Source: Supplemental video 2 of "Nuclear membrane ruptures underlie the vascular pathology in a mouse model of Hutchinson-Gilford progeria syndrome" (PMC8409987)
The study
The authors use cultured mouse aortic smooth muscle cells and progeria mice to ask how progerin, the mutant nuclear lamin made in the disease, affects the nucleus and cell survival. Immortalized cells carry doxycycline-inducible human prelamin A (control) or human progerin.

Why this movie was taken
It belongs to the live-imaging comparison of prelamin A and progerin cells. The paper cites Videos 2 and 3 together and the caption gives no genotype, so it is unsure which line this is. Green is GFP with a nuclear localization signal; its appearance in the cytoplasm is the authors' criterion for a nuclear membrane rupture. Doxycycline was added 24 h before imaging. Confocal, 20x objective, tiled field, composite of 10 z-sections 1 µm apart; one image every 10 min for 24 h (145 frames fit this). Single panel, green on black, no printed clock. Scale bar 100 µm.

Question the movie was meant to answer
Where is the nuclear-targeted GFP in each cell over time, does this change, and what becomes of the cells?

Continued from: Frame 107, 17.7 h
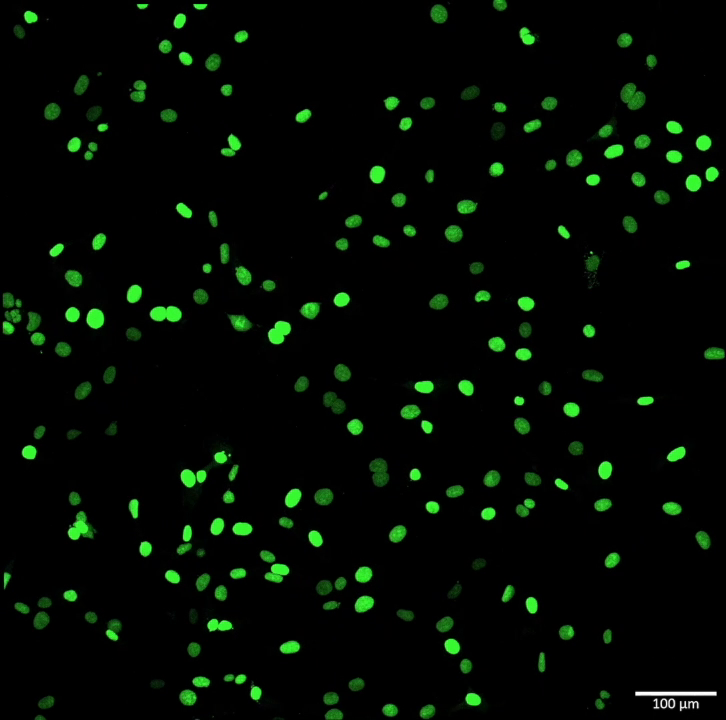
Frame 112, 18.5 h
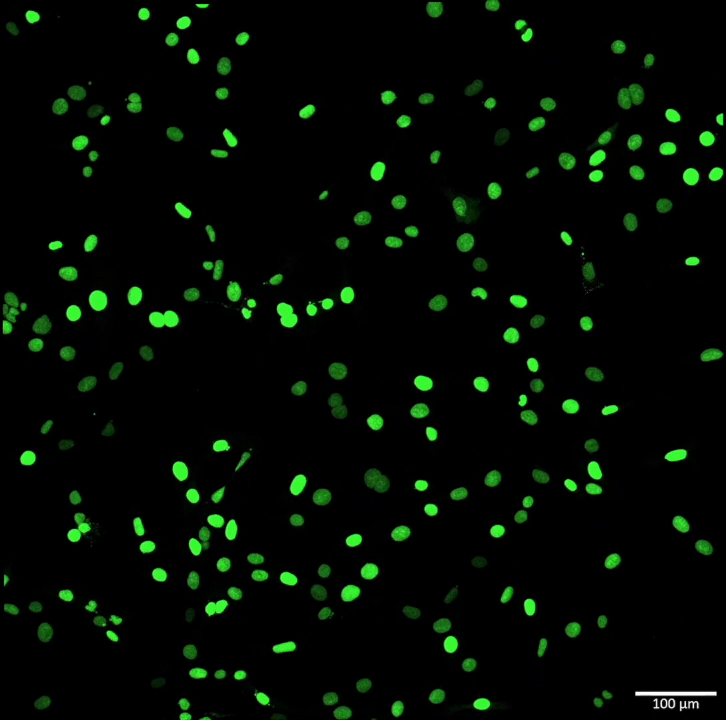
Mitosis resolves both neighbours left open at 17.7 h. Each compacts by 17.8 h, elongates and forms ragged twin bodies by 18.2 h; by 18.5 h both have two small, bright daughters, so they were dividing, not rupturing. At lower left, another nucleus gives way to a grainy patch at 18.2 h and then two lobed bodies, probably daughters still assembling envelopes.

Right of the upper-central group, the nucleus that leaked and recovered at 17.0–17.3 h is again surrounded by GFP at 18.5 h. It stays visible and flat, so a second tear is likely, perhaps at its weak protrusion; early mitosis is not excluded.

At lower left of centre, two nuclei taper toward each other along a thin GFP strand from 17.8 h, which fades by 18.5 h. This suggests a chromatin bridge from incomplete segregation, pulled as they separate. Nearby, the daughter with the bright dot clears its halo, consistent with resealing and re-import. The old halo's grainy patch shrinks to scattered specks, probably remnants.

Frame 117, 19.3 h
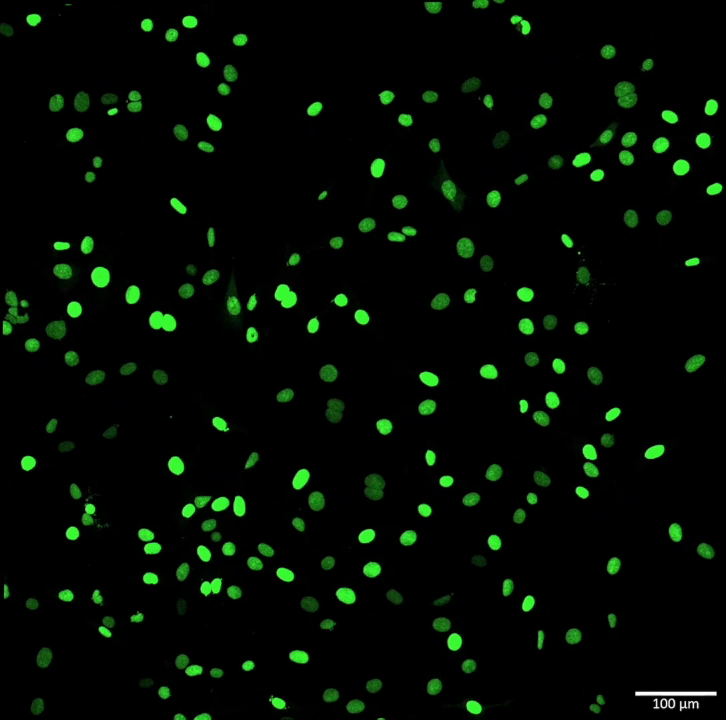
Repeated tearing and repair is now well supported in the cell right of the upper-central group. Its halo shrinks at 18.7 h and is gone by 18.8 h with a single nucleus left, which rules against mitosis; at 19.3 h GFP again fills the spindle-shaped cytoplasm. The same weak site has probably reopened, yet the cell stays alive and spread.

Left of the central group, another nucleus, sealed until 19.0 h, floods its tapered cell at 19.2 h. The nucleus remains visible with a bright spot inside at 19.3 h: probable rupture, early mitosis not excluded. A cell at upper right keeps GFP in its process all interval, suggesting slower resealing or import.

The two nuclei once joined by a strand move apart, and the upper one shortens abruptly at 19.0 h, as expected if a chromatin bridge snapped or slackened. Among the recent daughters, one nucleus develops a dark central hole from 18.8 h, perhaps a ring-shaped nucleus from faulty reassembly, and another keeps a thin tail.

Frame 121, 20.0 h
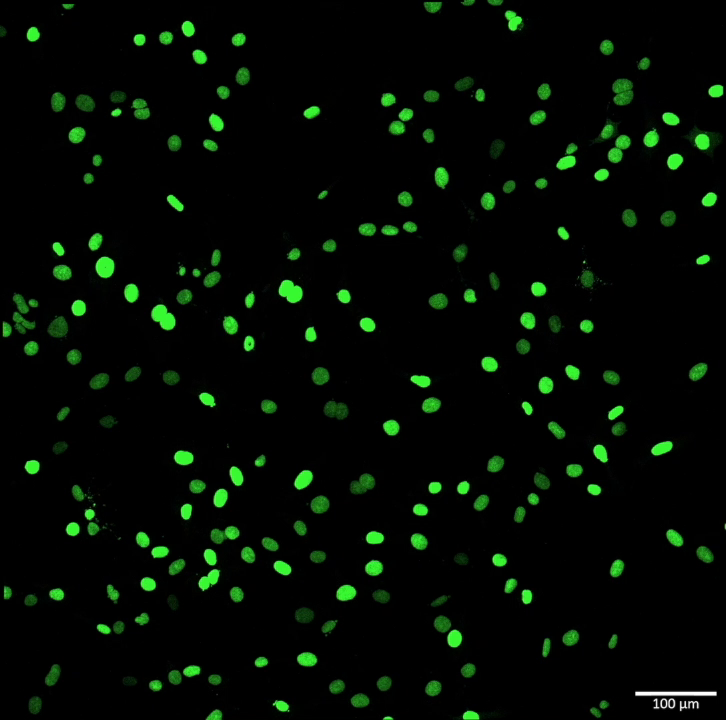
Brief tearing and repair now appears in several cells. Left of the central group, the cell left open at 19.3 h clears its cytoplasm by 19.5–19.7 h, leaving one nucleus with a small bump, so it ruptured rather than entered mitosis. The repeatedly leaking cell right of the upper-central group also reseals again, still with a protrusion. At far left, a large, flat nucleus gives this interval's widest spill: GFP covers its broad cytoplasm at 19.7–19.8 h and is withdrawn by 20.0 h. Farther right of centre, GFP fills a spindle cell around a dim nucleus at 19.7 h and that nucleus has refilled by 20.0 h.

At upper right, one nucleus dims with a halo at 19.5 h and recovers by 19.8 h; its neighbour then leaks at 20.0 h, outcome open.

Below centre, one member of a touching pair dims at 19.5 h as GFP streams into the cytoplasm, while the other holds its GFP; by 20.0 h the two are equally bright again. If they share cytoplasm, envelope failure is local to each nucleus, and both then import the escaped reporter.

A bright central nucleus narrows at one end without visible spill. Left of centre, a dim nucleus is replaced by small, rough bodies: faulty division or fragmentation, undecided.

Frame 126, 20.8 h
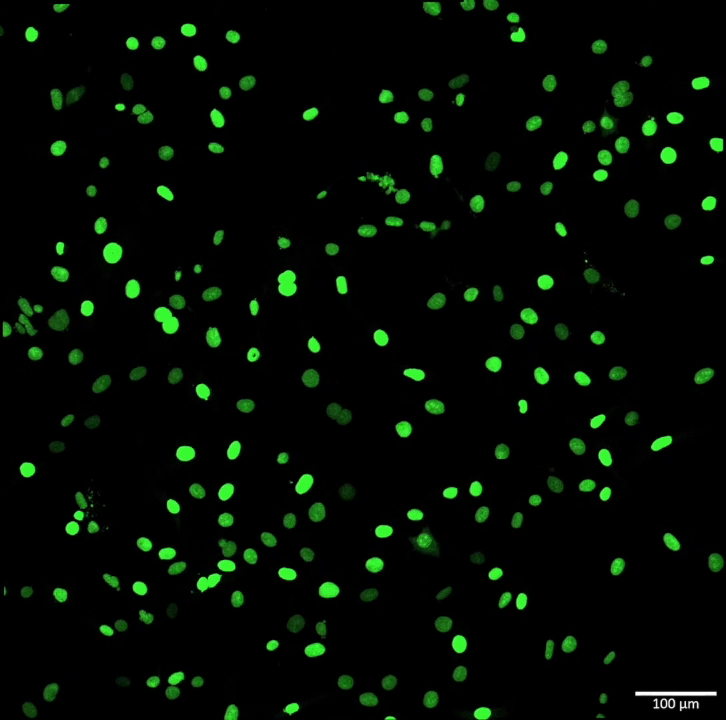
Several cells lose their nuclear outline in ways that look mitotic rather than torn. At upper left a nucleus floods its cell at 20.3 h, then the GFP draws up into a compact body that is elongating by 20.8 h. Below centre, the touching pair is replaced from 20.2 h by a single dim, round body, probably one binucleate cell whose two envelopes broke down together as it rounded. Below and right of centre, GFP fills an angular, still-spread cell at 20.8 h around a visible nucleus: rupture or mitotic entry, undecided.

In the upper centre, a flat bright nucleus leaves its place at 20.0 h as its cell rounds up. By 20.3 h the round body is mottled, then ragged, and by 20.8 h it is a row of fragments. Multipolar division and apoptosis would both fit so far.

True leaks continue. At upper right, the neighbour leaking at 20.0 h clears its cytoplasm by about 20.3 h around a single bright nucleus. The cell beside it again shows GFP around its nucleus from 20.5 h, suggesting reopening or incomplete repair. The ring-shaped nucleus keeps its hole after two hours, so it is a stable defect compatible with survival.

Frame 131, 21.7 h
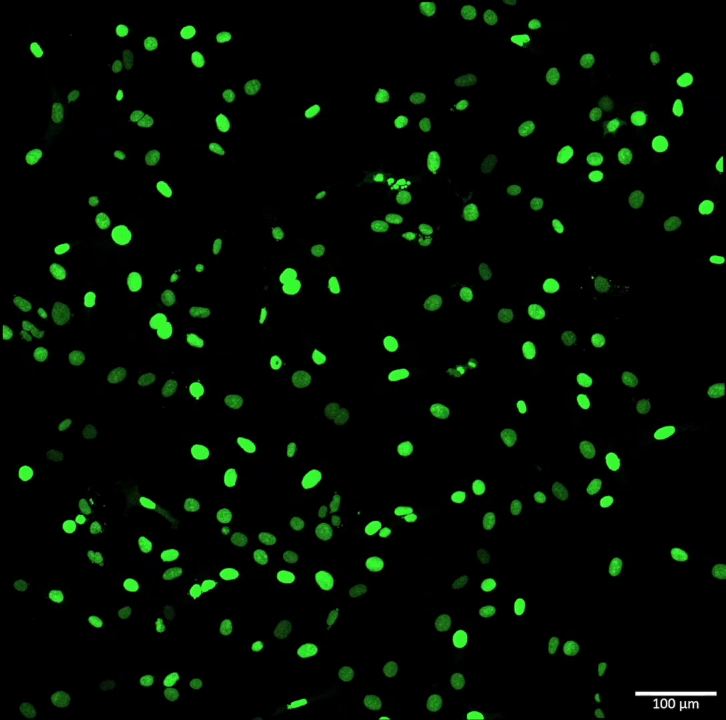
Mechanical strain now precedes an envelope leak in one cell. To the right of the old lower-left halo, an oval nucleus about 1.5 times as long as wide is stretched to three times by 21.2 h, still sealed. Ten minutes later GFP fills the spread cell body and its long processes. One narrow nucleus stays visible throughout, relaxing toward an oval as the cytoplasm fades by 21.7 h, so rupture followed by partial re-import fits better than mitosis. Traction from opposing processes probably squeezed the nucleus until its envelope tore.

Several floods instead end in division. The angular cell of 20.8 h rounds, breaks up at 21.2 h and leaves two small nuclei. At upper left two bodies pull apart by 21.2 h. At upper right, a touching pair of dim nuclei gives way at 21.2 h to one GFP-filled cell that rounds within 10 min: a binucleate cell entering mitosis as a unit. Below centre, the rounded binucleate cell becomes ragged at 21.0 h, then specks, then at least three unequal bodies: multipolar division is likely.

The upper-central fragments round into bright beads that hold GFP and stay together, so they may be micronuclei as readily as apoptotic bodies. At upper left, GFP newly surrounds an intact nucleus at 21.7 h, outcome open.

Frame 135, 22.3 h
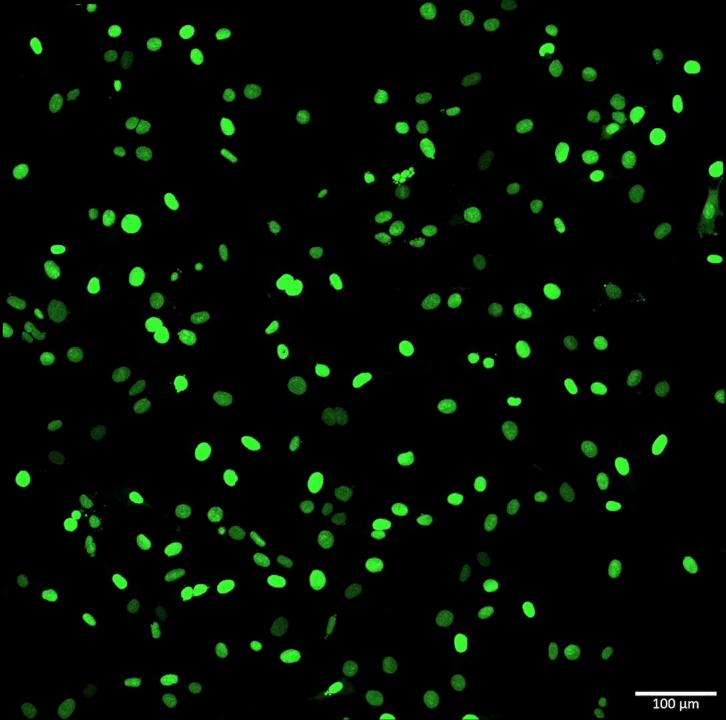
Two cells complete rupture and repair. The strained cell to the right of the old lower-left halo clears its cytoplasm while its rod-shaped nucleus shortens to an oval. Clearance takes roughly an hour, slower than many earlier leaks, so this tear was probably larger or slower to close. At upper left, GFP around the intact nucleus is already withdrawn by 21.8 h, within one frame, with no daughters.

Strain accompanies another release at the lower edge: GFP fills a long spindle cell around a rod-shaped nucleus at 21.8 h, then partly clears as the nucleus broadens, leaving a halo. At the right edge, GFP floods a spread cell at 22.3 h while its nucleus stays visible: rupture favoured, early mitosis possible.

At upper right, the rounded binucleate cell breaks into several pieces at 21.8 h and two main nuclei re-form from about 22.2 h, so it divided, though not necessarily evenly; its neighbour still leaks. Right of centre, a ragged pair becomes round daughters. Below centre, the three unequal bodies gain smoother outlines and persist, favouring multipolar division over lethal fragmentation.

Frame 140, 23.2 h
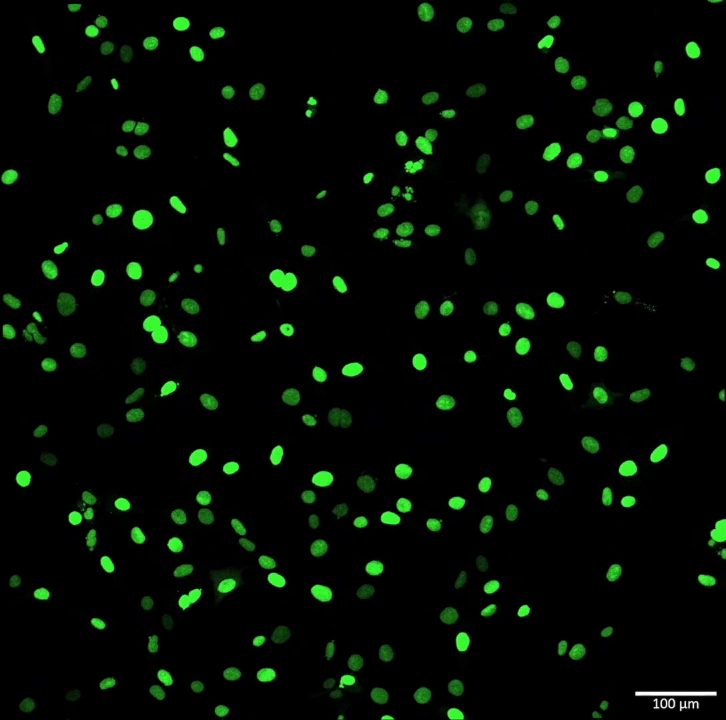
Several envelopes tear and recover in quick succession. The cell at the right edge left open at 22.3 h draws its GFP back into one bright nucleus by about 22.7 h, without daughters, so it ruptured. Right of centre, GFP floods an angular cell at 22.8 h, and another spread cell at lower left of centre follows at 23.0 h. In both, a single nucleus brightens while the cytoplasm fades by 23.2 h, so resealing and re-import are probably under way. A dimmer neighbour of the latter leaks at 22.8 h and mostly clears within one frame. The lower-edge spindle cell is slower: its process and body still hold faint GFP nearly 1.5 h after the spill, with a row of small bodies beside the nucleus.

Right of the upper-central group, GFP surrounds a still-visible nucleus at 23.2 h. This is not the repeatedly leaking cell, whose nucleus lies above it and stays sealed; rupture or mitotic entry is open.

In the upper centre, an isolated nucleus becomes ragged at 23.0 h, then two compact bright bodies: probable mitosis. Faint GFP now spreads through a flat cell around the clustered beads, hinting that they lie in a living, micronucleated cell. Below them, a dim nucleus breaks at 22.7 h into small bodies that brighten, probably another faulty division.

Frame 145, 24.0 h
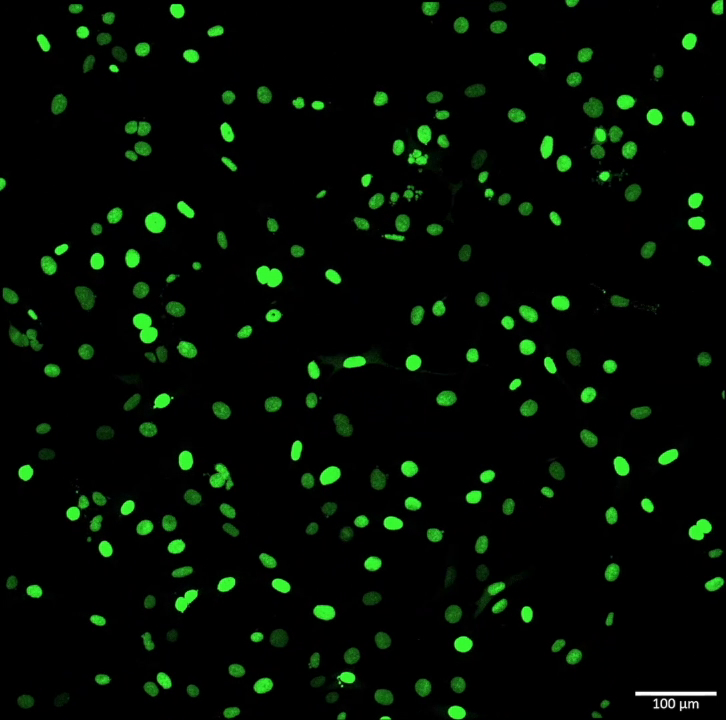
Short-lived envelope tears continue to the last frame, and one persistently leaky cell now appears to be dying. The two spread cells left open at 23.2 h clear their cytoplasm around single nuclei, completing repair. At upper left, the cell that leaked at 21.7 h floods again at 23.3 h and is nearly clear by 23.5 h, a second survived tear. Another at lower right leaks and recovers between 23.5 and 23.8 h. At centre, an elongated nucleus stretches further at 23.8 h as GFP fills the cell's processes, probably a strain-linked tear, still open at 24.0 h.

Right of the upper-central group, the cell left open at 23.2 h rounds, breaks up at 23.7 h and leaves two small nuclei, so it was dividing. The compact upper-central bodies also become separate nuclei, confirming division. The bead cluster keeps its bright bodies inside GFP-filled, spread cytoplasm, which favours a living cell with many micronuclei.

At upper right, a bright nucleus whose processes had been gaining GFP for over two hours shrinks by about a third at 24.0 h amid ragged fragments, probably apoptosis. The leak came first, though nothing shows that it caused the death. Overall, most ruptured cells repair and survive.

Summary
The nuclear envelope and importins keep NLS-GFP inside the nucleus, while the lamina helps the envelope withstand cytoskeletal force. At 0 h nearly every nucleus holds its reporter. Over 24 h the cells crawl and divide, and resolvable nuclei rise from about 140 to 220.

Mitosis causes much of the GFP release: the envelope disassembles, the cell rounds and two daughters refill, often within an hour (about 5–6 h, 8.0–8.7 h, 15.3–16.0 h). Other flat, spread cells flood with GFP and recover it around one nucleus. Good cases begin at 6.7 h and 10.5 h, and they become frequent from about 15.5 h. Most clear in 10–30 min, which implies resealing and re-import; one strained cell needs about an hour (21.3–22.3 h). Several cells leak two or three times. Some divisions yield three or more unequal nuclei. Deaths are few: one upper-right cell collapses at 24.0 h after more than two hours of leakage. The upper-central cell that breaks up from 20.3 h probably survives with many micronuclei.

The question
GFP is nuclear in most cells at any moment, but enters the cytoplasm briefly in dividing cells and in interphase ruptures. Clear ruptures include 10.5, 10.8, 12.0, 12.7, 13.3, 15.8, 17.0, 19.2, 19.7, 22.3 and 22.8 h, each ending with one GFP-filled nucleus. Most of these cells survive as far as they can be followed. The grainy lower-left halo is different: it lasts from 6.0 h to about 18 h and ends as specks. One death follows a slow leak, but cause is unproven. Ten-minute sampling and crowding make any count approximate.

The genotype is not stated, but the paired Video 3 looks far worse: many nuclei become clusters of blebs, GFP-filled cell bodies are common, and separate nuclear objects fall in number. In a later study of mouse smooth muscle clones, misshapen nuclei and ruptures were rare with lamin A (under 1% and 3%) and common with progerin (18% and 16%) [PMC12290114]. This movie is therefore probably the prelamin A control, an inference and not a measurement.

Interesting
1. Strain and tearing coincide in some cells: one nucleus stretches from 1.5 to 3 times as long as wide by 21.2 h, still sealed, and spills 10 min later; others stretch as they leak (12.7 h, 23.8 h). Yet some deform without spilling (13.7–13.8 h, 14.8 h). Strain may tear only weakened envelopes. Confidence is moderate. Image actin and lamins with NLS-GFP, then inhibit myosin or disrupt the LINC complex.

2. Tears recur in the same cells: left of the upper-central group (10.5, 12.0 h), at lower right (10.8, 12.7 h), at left (15.8, 17.5, 19.3 h), right of the upper-central group (17.0, 18.5, 19.3 h) and at upper left (21.7, 23.3 h). A small set of cells may carry persistent weak sites, some marked by a protrusion. Confidence is moderate to high. Image lamin B1, cGAS and ESCRT-III every minute to see whether tears recur at the protrusion.

3. Multipolar or faulty divisions are common (2.0, 8.0, 9.8, 10.5, 20.7 and 21.0 h), and two touching nuclear pairs enter mitosis as single cells (20.2, 21.2 h). Binucleate or polyploid cells, perhaps from immortalization, may divide with extra spindle poles. Confidence is moderate. Add histone and spindle markers, compare uninduced, prelamin A and progerin cells, and ask whether the resulting daughters rupture more often.

